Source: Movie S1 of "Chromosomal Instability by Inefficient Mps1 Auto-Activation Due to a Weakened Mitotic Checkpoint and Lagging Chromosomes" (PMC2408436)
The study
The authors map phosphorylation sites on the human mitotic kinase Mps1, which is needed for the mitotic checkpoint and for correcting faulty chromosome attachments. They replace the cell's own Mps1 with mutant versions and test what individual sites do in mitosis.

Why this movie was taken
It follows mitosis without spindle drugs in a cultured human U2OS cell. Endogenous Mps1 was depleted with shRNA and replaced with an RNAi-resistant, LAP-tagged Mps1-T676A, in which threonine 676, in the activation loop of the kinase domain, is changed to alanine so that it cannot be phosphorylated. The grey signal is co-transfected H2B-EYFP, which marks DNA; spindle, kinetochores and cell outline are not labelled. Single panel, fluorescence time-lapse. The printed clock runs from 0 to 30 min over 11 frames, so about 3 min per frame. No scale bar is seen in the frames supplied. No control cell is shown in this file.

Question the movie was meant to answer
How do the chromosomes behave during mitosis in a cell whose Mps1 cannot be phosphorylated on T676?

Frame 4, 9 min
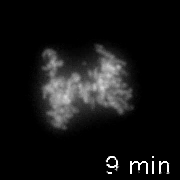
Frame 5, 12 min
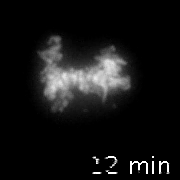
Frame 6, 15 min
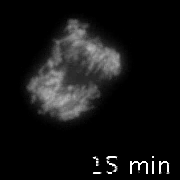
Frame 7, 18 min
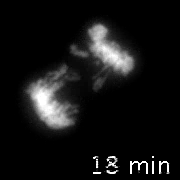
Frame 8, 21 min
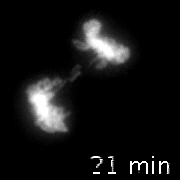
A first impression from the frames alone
The cell enters anaphase although chromosome clusters were off the plate when last seen. Seen: at 12 min the plate is a rough bar, with a large looped cluster off it toward one pole and a smaller group toward the other. At 15 min two sets are separating, and 18 min confirms anaphase. Known: Mps1 keeps APC/C-Cdc20 inhibited while kinetochores are unattached. Inference: T676A may leave too little checkpoint signal, since anaphase came only about 6-12 min after probable envelope breakdown. The clusters could have aligned in the unseen 3 min, but the cluster's persistence as a knob argues against that for at least one.

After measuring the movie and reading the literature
Anaphase follows while chromosomes look off the plate
In 1 of 1 cell in this movie, and again in the paper's second mutant movie, chromosomes were still off the midline in the last frame before anaphase, three minutes earlier; the source paper already reports this kind of event.

The observed sequence holds in this one cell, with limits. At 12 min the chromosomes form a rough bar that is still narrowing: its spread fell from 16.8 to 14.0 pixels since 9 min. A looped cluster with 9.7% of the H2B signal stands off one end. At 15 min two sets are separating, and 18 min is clear anaphase with laggards. The group on the other side is visible but measures weakly. Frames are not repeated and total signal is steady.

The spindle is not labelled, so the displacement rests on an assumed axis. Perpendicular to the bar, the cluster centre lies roughly 18-28 pixels off the middle. Had the spindle already pointed as in anaphase, it would lie in the middle plane; but then the DNA spread is 19.8 instead of about 14 pixels and there is no plate, so I favour the first reading.

Two tests went against the stronger claim that the cluster was still unaligned when anaphase began. First, the knob is not unusually close to the pole afterwards. At 15 min it averages 33 pixels, while the most poleward tenth of the DNA averages 40 pixels in both sets. Second, if both sisters of the cluster had gone to one daughter, the DNA ratio should shift by about 0.2 toward that side. The ratio is 0.84-0.96, slightly the other way, and the second movie gives 0.90-0.98. Its sisters therefore probably split, unless another error balanced it. What is shown is 'off the plate in the last frame before anaphase', not 'unattached at onset'.

Movie S2, the same mutant, repeats the sequence more cleanly with a small separate object off the plate at 15 min before anaphase at 18 min. That makes 2 of 2 mutant cells, both picked by the authors. No control movie exists, so the pixels cannot link this to T676A.

That link comes from the paper: 312 of 656 mutant cells missegregated against 18% of controls, and kinase activity was about 20% of normal. Normal nocodazole arrest and MG132 alignment mean the loss is at most partial. I put a weakened checkpoint at about 60% for this cell; mechanism was not tested here.

Nothing substantial is new. The abstract states that anaphase starts with misaligned and lagging chromosomes, and Fig. 2E prints this cell, with arrows only on the laggards. The 6-12 min interval fits later work in which Mps1 inhibition shortened mitosis in a U2OS-derived line from 18 to 12 min. The finding is real, expected for this mutant, and the paper's own claim.

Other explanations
1. The cluster aligned, or its sisters split normally, in the unseen 3 min: about 25%. For: the knob is not a poleward outlier in anaphase, and the upper daughter is not heavier. Simulated check: moving both sisters of a 9.7% cluster to one daughter shifts the ratio by about 0.2 (main frame 9: 0.895 to 1.087; S2 frame 8: 0.978 to 1.187). Observed 0.84-0.96, S2 scatter 0.90-0.98. So whole-cluster missegregation is disfavoured, unless another imbalance offsets it. Against: a similar knob with a similar share of DNA stays at the same end of the set.
2. Projection of a tilted or curved plate on a turning spindle: about 10%. For: at a 50 deg axis the cluster lies in the middle plane. Against: then the bar is not a plate (spread 19.8 px).
3. Slow congression or poor error correction with a normal checkpoint: about 4%. It explains off-plate chromosomes but not early onset; alignment is normal under MG132 (Fig. 2D).
4. Splice, drift or focus artefact: about 1%.
Any one cell may also belong to the 18% of wild-type rescue cells that missegregate, so one cell cannot assign the cause to T676A.

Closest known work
PMC2408436 (opened; the source): same cell and same claim. Left over: the unmarked 12 min cluster and this cell's 6-12 min timing, both details of one cell.
PMC2858645 (opened): nearest other paper. Inhibiting analog-sensitive Mps1 cut half-time from envelope breakdown to furrowing from 18 to 12 min in the U2OS-derived line and 22 to 10 min in HCT, and impaired alignment. Same kinase and direction; differs in acute strong inhibition rather than T676A, and DIC furrow timing.
PMC5025047 (abstract only, not opened): Mastl-null cells progress through mitosis with misaligned chromosomes; other gene.

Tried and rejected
Knob persistence as evidence of an unaligned chromosome at onset: I first read it as favourable (it leads the mean of its set by 8-10 px); rejected after comparing with the most poleward DNA of both sets. Daughter-mass ratio as proof of missegregation: it points the other way. Off-plate fraction at 12-20 px: does not separate this cell from S2; the >30 px tail depends on the chosen axis. Gamma 2.2 ratios (0.77-1.0 in the main movie) vary more but never reach the heavier-upper value expected. Repeated frames, loss of signal and saturation at 12-15 min: not found.

